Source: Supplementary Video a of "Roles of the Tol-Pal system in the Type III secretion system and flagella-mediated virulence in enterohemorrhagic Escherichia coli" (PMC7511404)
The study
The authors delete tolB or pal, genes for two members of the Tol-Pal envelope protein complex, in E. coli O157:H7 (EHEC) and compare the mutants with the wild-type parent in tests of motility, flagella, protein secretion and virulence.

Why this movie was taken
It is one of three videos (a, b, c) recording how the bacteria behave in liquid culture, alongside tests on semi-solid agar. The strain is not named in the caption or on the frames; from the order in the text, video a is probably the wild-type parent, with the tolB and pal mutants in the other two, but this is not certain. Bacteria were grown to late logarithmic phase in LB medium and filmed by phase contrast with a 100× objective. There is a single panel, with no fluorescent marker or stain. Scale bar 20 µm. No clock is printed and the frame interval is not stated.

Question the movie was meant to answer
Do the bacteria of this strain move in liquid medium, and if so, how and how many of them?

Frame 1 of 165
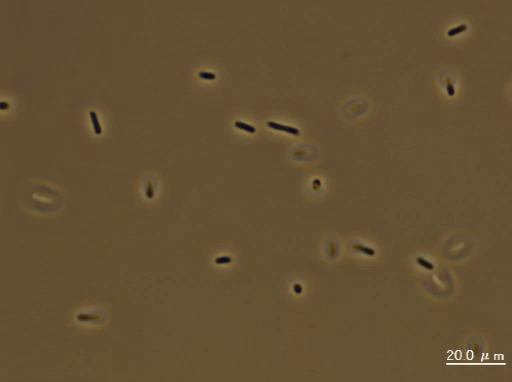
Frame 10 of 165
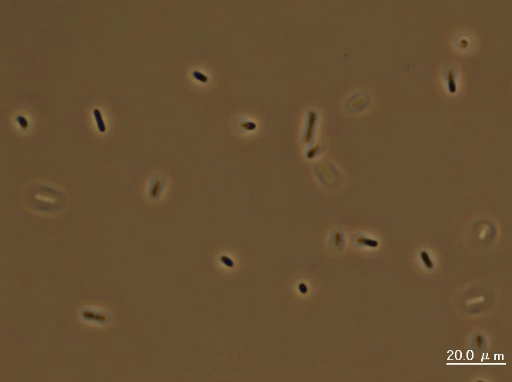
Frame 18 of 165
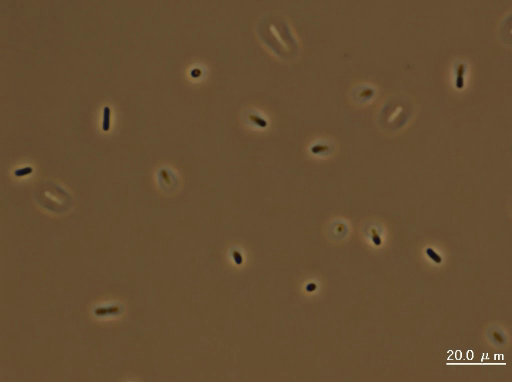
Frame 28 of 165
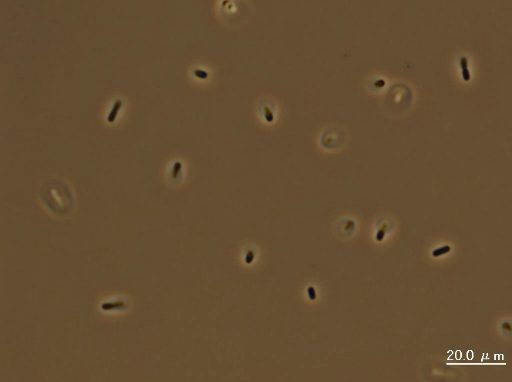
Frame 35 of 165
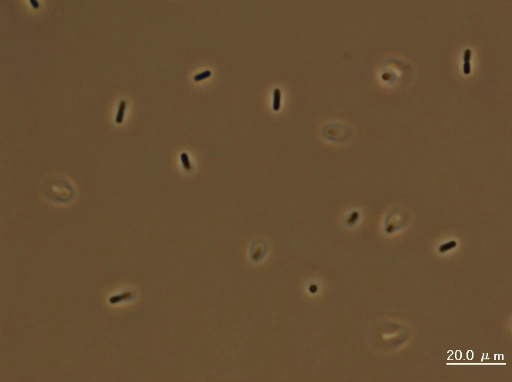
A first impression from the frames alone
Swimmers seem to curve in opposite senses at two depths, as if circling along two facing glass walls. Read by eye from the contact sheets. Bright-cored short swimmers bend counterclockwise as viewed: upper right at 15-47, lower edge at 29-47, top-edge entrant at 104-129, and the left-edge cell after it blurs (85-165). Dark, near-focus short swimmers mostly bend clockwise: left edge at 1-19, left-edge entrant at 62-77, upper-middle rod at 136-165, lower-right cell at about 127-135. Three cells appear to change sense when their focus changes: the left-edge swimmer (clockwise dark at 62-77, counterclockwise bright from 85), the upper-middle swimmer (counterclockwise bright at 121-132, clockwise dark at 136-165) and the lower swimmer (counterclockwise bright at 141-150, clockwise dark at about 155-160). Established: E. coli near a solid wall swims in circles because body and flagellar bundle counter-rotate beside it, and from one viewpoint the sense is opposite on opposite walls. Inference: the sample is a thin film, many swimmers follow its two surfaces, and their bundles turn with normal handedness. The notes treated these courses as runs, wobble and tumbles. Exception: the long cell in focus at 117-134 bends slightly counterclockwise and at 150-165 runs nearly straight. Uniform drift cannot give opposite curvatures.

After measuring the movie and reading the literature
Swimming bacteria tend to circle oppositely at two depths
In one short film of disease-causing E. coli, blurred swimmers nearly all curve counterclockwise while only four of seven sharply focused swimmers curve clockwise, a partial match to the known circling of bacteria beside two facing surfaces.

The test that would settle this, locating the walls in depth, cannot be run on this file, and a check made on the report's own results weakened half of the pattern. After I added swimming stretches first left out, only 4 of 7 dark, in-focus swimmers curve clockwise. The long cell is nearly straight, and a constricted cell turns counterclockwise in focus in two of its three stretches.

The other half holds. Bright-cored, defocused swimmers turn counterclockwise in 9 of 9 cells in the main setting, one of them only marginally, and in 8 of 9 or 5 of 6 in others. Passive cells scored the same way show no such bias. The bright-dark difference has a permutation p of 0.005 to 0.09 with the added stretches and 0.03 to 0.19 without them, so it depends on the analysis. Hand-chosen segments gave stronger values, 0.002 to 0.007, but I chose them unblinded.

The most instructive cell enters at the left edge, bends clockwise while dark (-48 degrees), then blurs and swims a nearly complete counterclockwise loop of about 22 µm radius. Another curves counterclockwise while bright and then clockwise in focus (+47, -95). The third cell named by the first reader is weak: its dark arc is only -11 degrees.

The biology behind the proposal is established. Body and flagellar bundle turn oppositely, and beside a solid wall this makes E. coli circle clockwise seen from the liquid. Two facing walls viewed from one side would give opposite senses. Several observations fit: swimmers mostly show one of two focus states, radii of the clear arcs resemble published ones, and the loop stays in one focus state. An open drop fits less well, since circling reverses at an air surface and the two boundaries would then look alike. But the two walls themselves are inferred, halo size gave no depth proof, and image parity is unknown. I put one wall-circling layer at about 85% and the two-wall reading at about 70%; the main rival is that in-focus cells are partly swimming free of any wall.

Videos b and c cannot test it, because almost nothing swims steadily there, in line with the paper's statement that the mutants are less motile. The source paper shows no tracks or curvature in the text passages searched or in the figures opened, 1 and 2. The phenomenon is long known; what might be left is two cells of O157:H7 apparently changing sense between layers, and an untested caution that motility filmed 'in liquid' may be partly swimming along glass.

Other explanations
1. One wall only: bright cells circle at a wall while in-focus cells swim in bulk or loosely near it. For: dark cells split 4 of 7, the long cell nearly straight, G CCW. Against: A, I, K and L bend clearly clockwise (-91, -48, -95, -186 deg). About 15%.
2. Chance, tumbles and hand-chosen segments. For: 11 or so cells, unblinded waypoints, p up to 0.19 in some settings. Against: near-full loop, bright sense consistent across cells and without cell I (8 of 8), passive control without the bias. About 11%.
3. Shear or drift turning cells. For: drift of about 1 px/frame. Against: swimming mostly about 5-8 px/frame, same sense counts with and without drift subtraction. About 2%.
4. Reversed motors or a slip surface. Reversal changes circling sense in H. pylori at one surface; E. coli tumbles instead (established). An air surface opposite glass would give the same sense from one side (inference). About 2%.
5. Tracking artefact: pixel-scale centroid shifts of blurred cells cannot make loops tens of pixels in radius. Negligible for cells A, I, K.

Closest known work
Nearest: PMC13078776 (passages read): E. coli swims clockwise seen from above a solid surface, radius peak about 10 µm. Same circling; no facing-wall comparison in the passages read.
PMC4438609 (passages read): simulation; CW at a no-slip wall, CCW at a slip surface. Same mechanism; sign change from slip, not from facing walls.
PMC5822344 (passages read): E. coli at an air-liquid interface mostly CCW, 14% CW, arcs joined by tumbles, mean radius 24.4 µm. Similar arcs, and shows that exceptions are normal; single interface.
PMC12442700 (passages read): surface-trapped E. coli circle clockwise and tumbling aids escape.
PMC7834020 (passages read): H. pylori reverses circling at one surface when motors switch; different cause.
PMC5082759: keyword read gave no match; abstract only, 3D tracking near a surface.
Left as new: at most the strain (EHEC O157:H7) and individual cells seen changing sense (2 clear). My searches did not find that exact case; that is not proof of absence.

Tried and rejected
Raw automatic links for fast cells were unreliable (swimmer J was joined to the long cell near 112-126); tracks were redone with waypoints and checked in crops. K's first waypoint track missed its detections at 141-162 and was replaced by automatic track 351. My first set omitted the long cell, G after 115 and bottom-left swimmer M; adding them cost the dark half support. A right-edge piece (Q) was dropped as cut by the frame. Wider windows or no turn cut weakened p to 0.05-0.19. Halo radius did not separate swimmers from bright passive cells (12.3 vs 12.5 px). Bright and dark passive drift were similar, so no flow profile was read. No time units: frame interval unknown, the first five frames are near-identical, frame 39 nearly repeats 38, frame-to-frame change alternates.

